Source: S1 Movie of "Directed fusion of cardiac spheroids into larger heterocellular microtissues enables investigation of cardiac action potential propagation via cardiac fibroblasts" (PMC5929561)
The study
The authors grow scaffold-free 3D spheroids from neonatal rat ventricular myocytes and/or cardiac fibroblasts, let them fuse into larger tissues, and study their fusion and electrical behaviour by optical mapping and computer modelling.

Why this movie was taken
It accompanies the description of the optical mapping method. A single panel shows one elongated microtissue, 7 h after five spheroids were placed in a row in a non-adhesive agarose trough. All five are myocyte spheroids with 5% added fibroblasts; there is no fibroblast-only spheroid. The tissue is loaded with the voltage-sensitive dye di-4-ANEPPS, so grey-level changes can report membrane potential; movement can also alter the signal. In the frames the tissue looks darker than its surroundings. Pacing is at 1 Hz; in the paper's method a glass microelectrode stimulates one outer spheroid, but which end is not marked here. The printed clock runs from 0.0 to 5107.2 ms, about 20 ms per frame. No scale bar.

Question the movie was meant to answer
During pacing, what changes, if any, occur in the dye signal and in the tissue's shape or position, when and where?

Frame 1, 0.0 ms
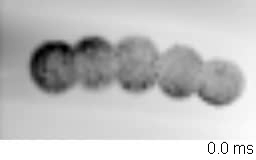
Five balls of neonatal rat ventricular myocytes, each with 5% added fibroblasts, are joining into one cardiac tissue. Fusion is still early at 7 h: each spheroid keeps its round outline, with clefts at the four junctions, so cells have met across the contacts but have not yet remodelled the row into a smooth rod.

In heart tissue generally, a stimulus depolarises myocytes through sodium channels, current passes to neighbours through connexin gap junctions, and calcium entry with sarcoplasmic reticulum release then drives contraction. Fibroblasts supply matrix and adhesion but do not fire action potentials themselves. The narrow junctions are therefore the critical places: 1 Hz pacing from one outer spheroid will test whether enough coupling has formed there to carry excitation through all five. Di-4-ANEPPS in the membranes should report each depolarisation as a small grey-level change, while contraction should pull on the outlines and could alter the signal too.

One frame cannot show whether the cells are at rest or mid-beat. The darker rims, strongest on one end spheroid and its neighbour, probably reflect uneven dye, thickness or lighting; static grey level is not a voltage map. Synchrony, conduction and contraction all remain to be seen.

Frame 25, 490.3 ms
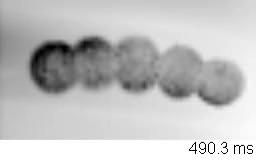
The tissue stays mechanically quiet through this half second: all five spheroids keep their outlines, spacing and clefts, and no grey-level change stands out from frame-to-frame flicker in any of them. Because pacing at 1 Hz delivers one stimulus per second, this window covers only about half a cycle, and the simplest reading is that the myocytes are resting between beats. At rest, potassium conductance would hold the membrane negative, while the sarcoplasmic reticulum and sodium-calcium exchange keep cytosolic calcium too low for crossbridges to form.

The dye supports electrical rest as well. Averaged over the middle of each spheroid, the di-4-ANEPPS signal wanders by only about 1%, so an action potential shared by most cells, which typically changes it by a few percent, should have shown. Failed capture remains possible, and a response limited to a few cells could be missed. A neonatal rat twitch usually lasts a few hundred milliseconds, so an obvious one should also have shown here; the rest of the cycle is the test.

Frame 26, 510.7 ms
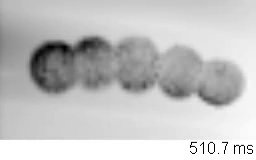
The myocytes depolarise. Within this single 20 ms step the first four spheroids, counting from the darkest-rimmed end, all turn paler by about 4 to 9%, several times the usual flicker, while the surrounding bath does not change. Di-4-ANEPPS fluorescence typically falls on depolarisation at long emission wavelengths (traces from this dye are inverted for that reason, PMC7264405), so paling has the right sign if the display is inverted, as the dark look of the dyed tissue suggests. Nothing has moved measurably yet, so displacement cannot explain it.

The fifth, far spheroid lags. It pales by only about 1%, from roughly 2% beside its junction to under 1% at its outer side. The frame has probably caught the wavefront just entering it, so sodium current is spreading toward the far end and the electrode is probably at the darkest-rimmed end. The order among the first four is too fast for this frame rate, but excitation of all four means their three young junctions probably conduct. Whether the fourth junction does should show in the next frame, and contraction should follow as calcium is released.

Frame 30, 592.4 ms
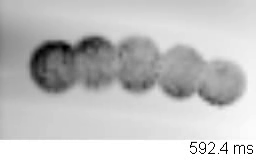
The microtissue contracts right behind its depolarisation. By 531 ms the far spheroid has paled to nearly 3% while the four before it are already darkening back, so the wavefront has crossed the last junction and all five spheroids have been excited, the far one last. By 552 ms the dye change in the first four has fallen to about a third or less of its peak, a fast early repolarisation.

Movement is already measurable at 531 ms, at most about 20 ms after depolarisation was caught, a plausible delay for calcium release and troponin binding. It builds smoothly rather than as one step: by 592 ms the second to fourth spheroids have shifted away from the darkest-rimmed end by about 0.4% of the row's length and the far one by 0.6%, while that end's outer edge stays almost fixed. The first two spheroids also move sideways by about 0.25%, so the row bends as well as slides. Excitation before motion makes a passive nudge unlikely. The near-simultaneous shift does not show which spheroids generate the force, since contracting ones can drag others through the junctions. From here on, residual dye change is mixed with motion.

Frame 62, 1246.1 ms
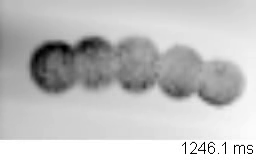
The myocytes reach peak contraction and then relax. Displacement peaks near 613 ms, at about 0.5% of the row's length for the second to fourth spheroids and 0.65% for the far one. At the peak the middle spheroid is about 1% narrower along the row, while the others look slightly stretched; tilting out of the focal plane could add to both. The row then recoils gradually: half the shift is gone by about 715 to 735 ms and most of it by 800 to 840 ms. The half-width is about 165 to 185 ms, which fits a neonatal rat twitch. In such myocytes, SERCA and sodium-calcium exchange lower cytosolic calcium, crossbridges detach, and elastic recoil restores the shape.

The dye change is back within flicker by about 715 ms, when half the displacement remains. Voltage therefore seems to recover before force does, as expected, although motion contaminates the late signal.

The return is not quite complete: the four spheroids rest about 0.1% of the row's length farther out than before the beat, perhaps through viscous creep or sliding in the trough. The clefts remain intact. If the tissue follows 1 Hz, the next depolarisation should come near 1510 ms.

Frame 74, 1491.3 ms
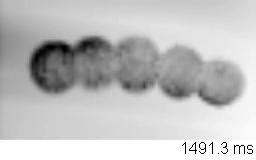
The microtissue stays mechanically and electrically at rest through this interval: all five spheroids, their clefts and their outer edges hold the position they had settled into by about 900 ms, and no dye change rises above flicker. The quiet phase has now lasted nearly 600 ms, as expected if the myocytes are in diastole, with calcium back in the sarcoplasmic reticulum and sodium channels recovered and ready for another stimulus.

The row does not drift during this pause. Its small outward offset, about 0.1% of the row's length, was therefore left by the beat rather than by steady sliding. No extra beat is visible either, although neonatal myocytes often fire spontaneously, so any pacemaking here is either slower than the stimulus or too local to see. Rest alone cannot show that the pacing captures the tissue. A second paling near 1510 ms that again reaches the far spheroid last, followed by a shift within about 20 ms, would be the real support for a 1 Hz rhythm.

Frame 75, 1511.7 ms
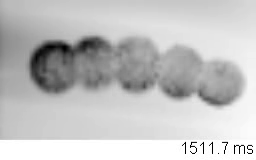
The myocytes depolarise a second time, one second after the first. The first four spheroids from the darkest-rimmed end pale together by about 4 to 8% in this 20 ms step, while the bath stays constant and no spheroid has measurably moved.

The far spheroid again lags, paling by only about 2% on average, but this time the front inside it is easier to see: roughly 4% beside the junction with its neighbour, falling to about 1% at its outer side. The action potential is therefore travelling outward through that spheroid, away from the darkest-rimmed end, as in the first beat. Repeating the same order makes a random or compression effect very unlikely, and stimulation at the darkest-rimmed end the best reading. It also means that current passes the fourth junction promptly, as expected if connexin coupling is already adequate there.

The interval between the two depolarisations is 1.00 s to within a frame, as 1:1 capture predicts. Contraction should become measurable by about 1530 ms.

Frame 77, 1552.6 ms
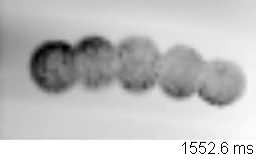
The myocytes contract a second time, on schedule behind their depolarisation. At 1532 ms the far spheroid reaches its strongest paling, about 3%, while the four before it are already darkening back, so excitation has again ended at the far end. By then the second to fifth spheroids have shifted about 0.15% of the row's length away from the darkest-rimmed end, and by 1552.6 ms by 0.3 to 0.4%, with that end's outer edge almost fixed. Excitation and motion therefore follow each other within about 20 ms in both beats, and both repeat after 1.00 s to within a frame. This strongly favours 1:1 capture of the 1 Hz pacing, although without a stimulus marker spontaneous beating near that rate is not strictly excluded.

The row becomes slightly longer in projection rather than shorter, while its first two spheroids also move sideways. Perhaps cells squeeze some spheroids along the row's axis, or the curved row bends or tilts. The near-simultaneous shift does not show the order of activation; the dye does, at least for the last junction. By 1552.6 ms the paling has fallen by about half or more in the first four spheroids, an early repolarisation now mixed with motion.

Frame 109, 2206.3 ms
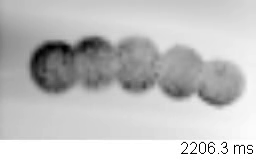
The myocytes complete their second contraction and relax. Displacement peaks near 1614 to 1634 ms, at about 0.4% of the row's length for the second to fourth spheroids and 0.6% for the far one, with the middle spheroid again about 1% narrower along the row. The row then recoils gradually, half of it by about 1700 to 1716 ms and most by 1780 to 1820 ms, so the tissue repeats a similar cycle of activation, recoil and rest. Calcium removal by SERCA and sodium-calcium exchange probably sets this timing.

The dye change is back within flicker by about 1675 ms, while some 70% of the displacement remains, so repolarisation again seems to lead relaxation.

The dark rim of the far end spheroid changes from patchy to continuous as it returns, which may be slight turning. The row settles a little farther out than before this beat, by under 0.1% of its length, adding to the offset left by the first. No extra beat interrupts the rest, which again fits 1:1 capture. All four junctions hold under the repeated load. The next depolarisation is due near 2510 ms.

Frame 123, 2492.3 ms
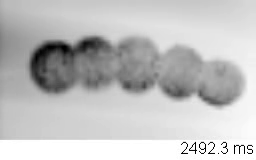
The microtissue stays mechanically and electrically at rest: all five spheroids, their clefts and both ends hold the position reached after the second beat, and no dye change rises above flicker. This second pause has now lasted at least 610 ms, similar to the one before the second contraction. The myocytes are therefore probably in diastole again, awaiting the next stimulus.

The resting position is not quite the original one: after two beats the far end lies about 0.1 to 0.2% of the row's length farther out. The young junctions recoil almost elastically, with no visible tearing, but each beat has left a small offset. Viscous creep of the tissue or sliding in the trough could cause it. Fusion itself, which depends on adhesion and cytoskeletal remodelling over hours, would not be expected to show within seconds.

The far end spheroid keeps its continuous dark rim throughout. The quiet fits 1:1 capture and, less well, spontaneous beating near 1 Hz. A third depolarisation near 2510 ms, followed by a shift by about 2530 ms, would strengthen the case for regular pacing.

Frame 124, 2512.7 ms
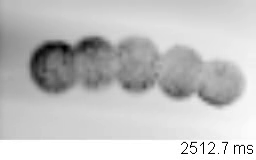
The myocytes depolarise a third time, again at 1.00 s. In this 20 ms step all five spheroids pale together by about 5 to 9%, while the bath does not change and no part of the row has measurably moved.

This time the far spheroid is fully included, at about 5% throughout, where it lagged in the first two beats. That need not mean a change in conduction. Successive looks at the beat are 1001 ms apart, so with exact 1 Hz pacing each falls about 1 ms later in the cycle; the frame has probably just slipped past the moment when the front crosses that spheroid. If so, the crossing takes only about a millisecond or two, as expected of well-coupled myocytes with rapid sodium upstrokes, and all four junctions conduct.

Because the paling is tissue-wide, precedes motion and recurs with the pacing period, an action potential is much likelier than compression. The simultaneous change gives no direction for this beat. Contraction should be measurable by about 2530 ms.

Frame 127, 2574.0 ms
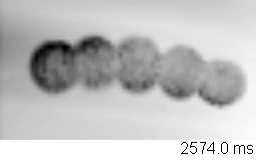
The myocytes contract a third time, again on schedule. By 2533 ms the second to fifth spheroids have already shifted about 0.15% of the row's length away from the darkest-rimmed end, and by 2574 ms by 0.3 to 0.5%, still increasing, with that end's outer edge almost fixed. Meanwhile the paling falls in all five spheroids, to well under half its peak by 2554 ms, so the membrane is probably repolarising while force still builds: the usual order, since calcium and crossbridges outlast the early part of the action potential.

Both intervals between beats, for depolarisation and for motion, are 1.00 s to within one frame. Spontaneous neonatal beating usually drifts more, so 1:1 capture of the 1 Hz stimulus is the best reading, though three beats with no stimulus marker do not prove it.

The similar build-up each time suggests that calcium release and crossbridge recruitment repeat closely and the junctions still transmit the force. The far end spheroid's rim turns patchy as it shifts, so it probably follows the mechanical cycle through slight turning. The late dye signal is mixed with this motion.

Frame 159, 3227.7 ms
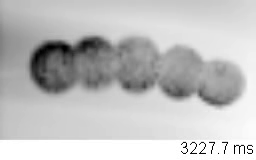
The myocytes complete their third contraction and relax. Displacement peaks near 2615 to 2635 ms, at about 0.4% of the row's length for the second to fourth spheroids and 0.55% for the far one, and the middle spheroid is again slightly narrower along the row. Half the shift is gone by about 2717 ms and most by 2780 to 2820 ms, close to the timing of the first two beats. Calcium removal and recoil therefore show no slowing from beat to beat.

The return again falls short by a little, under 0.1% of the row's length. The peak position hardly changes between beats, so this creeping rest position makes each excursion slightly smaller than the last. Incomplete relaxation, viscous creep or sliding in the trough could all do this.

The duration argues against a direct push from the stimulus: pacing pulses usually last only milliseconds, whereas a twitch lasts hundreds. The far end spheroid's rim again becomes continuous on return. The dye is near baseline by about 2680 ms, before the row has recoiled by half, so repolarisation again precedes relaxation. The next depolarisation is due near 3510 ms.

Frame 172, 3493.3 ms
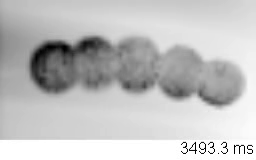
The microtissue stays mechanically and electrically at rest: all five spheroids, their clefts and both ends hold the position reached by 2901 ms, and no dye change rises above flicker. This third pause has now lasted at least 590 ms, much like the earlier ones, so the myocytes are probably in diastole again, with membrane potential near rest and calcium low. The far end spheroid's rim stays continuous, as expected if that feature follows position rather than voltage.

No extra movement or paling breaks the pause, so if any cells fire spontaneously between stimuli, they do not excite or visibly move the row. That keeps 1:1 capture as the best reading without proving it.

Two tests come next. A tissue-wide paling near 3510 ms would be a fourth depolarisation at the same phase. A shift measurable by about 3535 ms would show that excitation still leads contraction by about the same interval.

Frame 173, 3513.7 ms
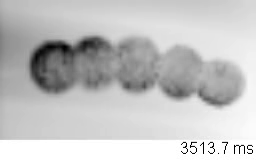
The myocytes depolarise a fourth time while the row is still mechanically at rest. All five spheroids pale in this 20 ms step, by about 4 to 7%, several times the flicker seen between beats, whereas the bath does not change. The outlines, clefts and both ends hold position, so displacement is not the cause.

This is the fourth such change, each 1.00 s after the last and each just before the row moves. The far spheroid pales as much as its neighbour, as in the third beat, so the front had already passed through all four junctions when the frame was taken and gives no direction here. The change is slightly weaker than in earlier beats in every spheroid. That may be sampling or compression rather than a smaller action potential, since one 20 ms sample cannot fix the peak.

The sign is the one expected of di-4-ANEPPS if the display is inverted: lower fluorescence on depolarisation, shown paler. Regular excitation of every spheroid favours 1:1 capture. Movement should be measurable by about 3535 ms.

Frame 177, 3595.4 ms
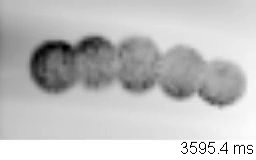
The myocytes contract a fourth time, keeping the 1 Hz rhythm. By 3534 ms the second to fifth spheroids have already moved about 0.15% of the row's length away from the darkest-rimmed end; by 3595 ms the shift has grown to nearly 0.4% for the inner three and just over 0.5% for the far one, with the fixed end's outer edge almost still. The first two spheroids again move sideways. Three successive intervals of 1.00 s further favour 1:1 capture over spontaneous beating.

The darkening after 3513.7 ms is repolarisation, not loss of the signal: at 3534 ms every spheroid is still 2 to 5% paler than at rest, and the change then falls away over the next frames. Half of the dye change goes within roughly 20 to 60 ms, a fast early repolarisation, and the remaining tail overlaps the contraction, so its end cannot be timed cleanly. Depolarisation, early repolarisation and rising force thus follow in the normal order.

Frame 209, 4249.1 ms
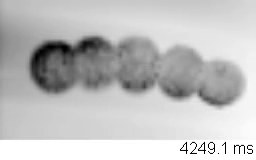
The myocytes finish their fourth contraction and relax. Displacement peaks by about 3600 to 3640 ms, then falls gradually: half is gone by about 3700 to 3718 ms and most by 3780 to 3840 ms, while the darkest-rimmed end's outer edge stays almost fixed. The half-width is therefore about 165 ms, as in the earlier beats, and the whole visible cycle about 300 ms. That fits a neonatal rat twitch, and probably includes calcium removal and elastic recoil as well as active force.

The dye change is back within flicker by about 3680 ms, while roughly two thirds of the displacement remains, so repolarisation is largely over before the tissue relaxes.

The far spheroid's rim again becomes smoother and more continuous on return, following position. The row settles once more very slightly farther out, by under 0.05% of its length, so recoil is nearly but not fully complete. No extra beat or tearing appears, and the young junctions still hold under repeated load. A fifth depolarisation is due near 4515 ms.

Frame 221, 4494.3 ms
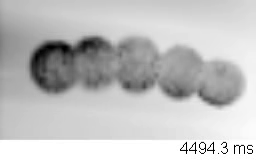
The microtissue stays at rest between its fourth and expected fifth contractions: all five spheroids, the four clefts and both ends hold the position reached by 3922 ms, and no dye change rises above flicker. This pause has lasted at least 570 ms, like the earlier ones, so the myocytes are probably in diastole, with the membrane near its resting potential and calcium too low for crossbridges to pull.

The resting position has crept outward over the four beats, by 0.2 to 0.3% of the row's length at the far end, although it is steady within this pause. The offset could be viscous creep, sliding in the trough, or a little residual tension from slightly raised diastolic calcium; position alone cannot separate these. The far spheroid's rim stays continuous.

No extra movement or paling interrupts the pause, so 1:1 capture remains the best reading. A tissue-wide paling near 4515 ms, followed by a shift by about 4535 ms, would extend the rhythm to a fifth beat.

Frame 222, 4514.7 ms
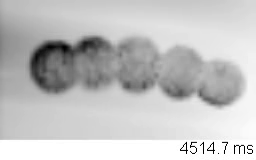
The myocytes depolarise a fifth time, just before their expected contraction. All five spheroids pale together in this 20 ms step, by about 4 to 9%, while the bath stays constant and the outlines, clefts and both ends hold position. The far spheroid responds fully and almost evenly, so excitation has already crossed all four junctions.

Depolarisation has now come at this phase in all five cycles, each 1.00 s after the last to within a frame. The size of the change in each spheroid is close to that of the first and third beats, so the dye shows no clear loss of signal over the run. The raw change looks largest in the darkest-rimmed spheroid, but that reflects uneven dye or lighting more than a larger action potential.

With excitation regular and complete, 1:1 capture of the 1 Hz pacing is the best reading. Calcium release and crossbridge recruitment should now produce a shared shift by about 4535 ms.

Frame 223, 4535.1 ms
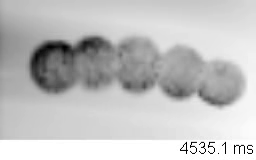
The myocytes begin their fifth contraction while their membranes are already repolarising. The second to fifth spheroids have shifted about 0.15% of the row's length away from the darkest-rimmed end since rest, and the first two have started to move sideways. The shift is hard to see by eye but matches the first step of each earlier beat, about 20 ms after depolarisation was caught.

All five spheroids are darker than 20 ms ago yet still about 3 to 7% paler than at rest. This darkening is therefore the early fall of the action potential, not a separate signal or a reversal of polarity. The far spheroid has fallen at least as far as the others, so it is no longer behind them.

Force is rising as voltage falls, because calcium must be released and bind troponin before crossbridges pull. The shift should go on growing for another 60 to 100 ms while the dye change fades.

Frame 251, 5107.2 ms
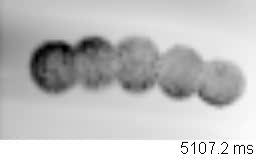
The myocytes complete a fifth contraction and relax, as clearly as before. The shift that had begun by 4535 ms peaks near 4597 to 4638 ms, at about 0.35% of the row's length for the second to fourth spheroids and just over 0.5% for the far one, whose rim turns patchy. Half is gone by about 4700 to 4720 ms and most by 4760 to 4800 ms; the rim is more continuous by 4923 ms.

The paling fades over the same period and is within flicker by about 4720 ms, so repolarisation is largely over when the row has recoiled by half. Its later part is mixed with motion.

Five depolarisations, each followed by a twitch, strongly favour 1:1 capture. The excursion of the far end, measured from its own rest, is about a fifth smaller than in the first beat, mainly because the resting position has crept outward by 0.2 to 0.4% of the row's length; the peak position barely changed. Creep, sliding or incomplete relaxation could explain that. Fusion does not visibly advance in five seconds. The far end was excited last in the first two beats, but the order among the other four would need faster imaging.

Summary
Five myocyte spheroids, each with 5% fibroblasts, are fused enough to be excited and to move as one tissue while keeping round outlines and clefts. The movie shows both ends of excitation-contraction coupling. At 510.7, 1511.7, 2512.7, 3513.7 and 4514.7 ms the tissue pales by about 4 to 9% before anything moves: depolarisation reported by di-4-ANEPPS. In the first two beats the far spheroid lags and the front is caught inside it, so excitation runs away from the darkest-rimmed end. About 20 ms later, by 531, 1532, 2533, 3534 and 4535 ms, the four spheroids beyond that end are already moving away from it. Displacement peaks about 100 ms after depolarisation, at roughly 0.4 to 0.5% of the row's length for the inner spheroids and 0.5 to 0.65% for the far one, and is half gone after about 200 ms. The dye recovers before the row relaxes. Known steps in between are gap-junction current, calcium release and crossbridge force, then calcium removal and recoil; these are not imaged here. Recoil is slightly incomplete, and fusion does not visibly advance in five seconds.

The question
Both change, once per second. The dye signal changes first, in all five spheroids. Compare 490.3 with 510.7 ms, where the far spheroid has barely paled, and 2492.3 with 2512.7 ms, where all five have. The bath does not change, and no paling of this size occurs between beats. Position changes next: compare rest at 1491.3 with the shift at 1552.6 ms, or 3513.7 with 3595.4 ms. The darkest-rimmed end's outer edge stays almost fixed, though the first two spheroids move sideways. The 1.00 s intervals strongly favour 1:1 capture, without a stimulus marker to prove it. The stimulated end is inferred to be the darkest-rimmed one. The order among the first four spheroids is too fast to resolve at 20 ms, and late repolarisation is mixed with motion. In the authors' 1 ms-scale recording of an all-myocyte row (S4 Movie), activation takes about 11 ms from one end spheroid to the other, which fits.

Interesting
1. The front appears inside the far spheroid in the first two beats but has passed in the next three. Successive samples are 1001 ms apart, so with exact 1 Hz pacing each falls about 1 ms later, implying a crossing time of one or two milliseconds. I am fairly confident of the direction, less of the speed. Full-rate frames with the stimulus time marked would settle both, and show any delay at each junction.

2. The middle spheroid narrows by about 1% along the row at peak contraction, while the row as a whole lengthens slightly and its first two spheroids move sideways. The pattern repeats in every beat, but tilting out of the plane could contribute. Side-view imaging, with and without the electrode, would separate active shortening from passive stretch and bending.

3. Each beat leaves the row slightly farther out, in total 0.2 to 0.4% of its length at the far end, and the far end's excursion shrinks by about a fifth while its peak position hardly changes. I am moderately sure, since the offsets are below one pixel. Creep, sliding in the trough or incomplete relaxation could explain it. A pause in pacing, a calcium dye, and faster pacing with and without SERCA inhibition would tell them apart.

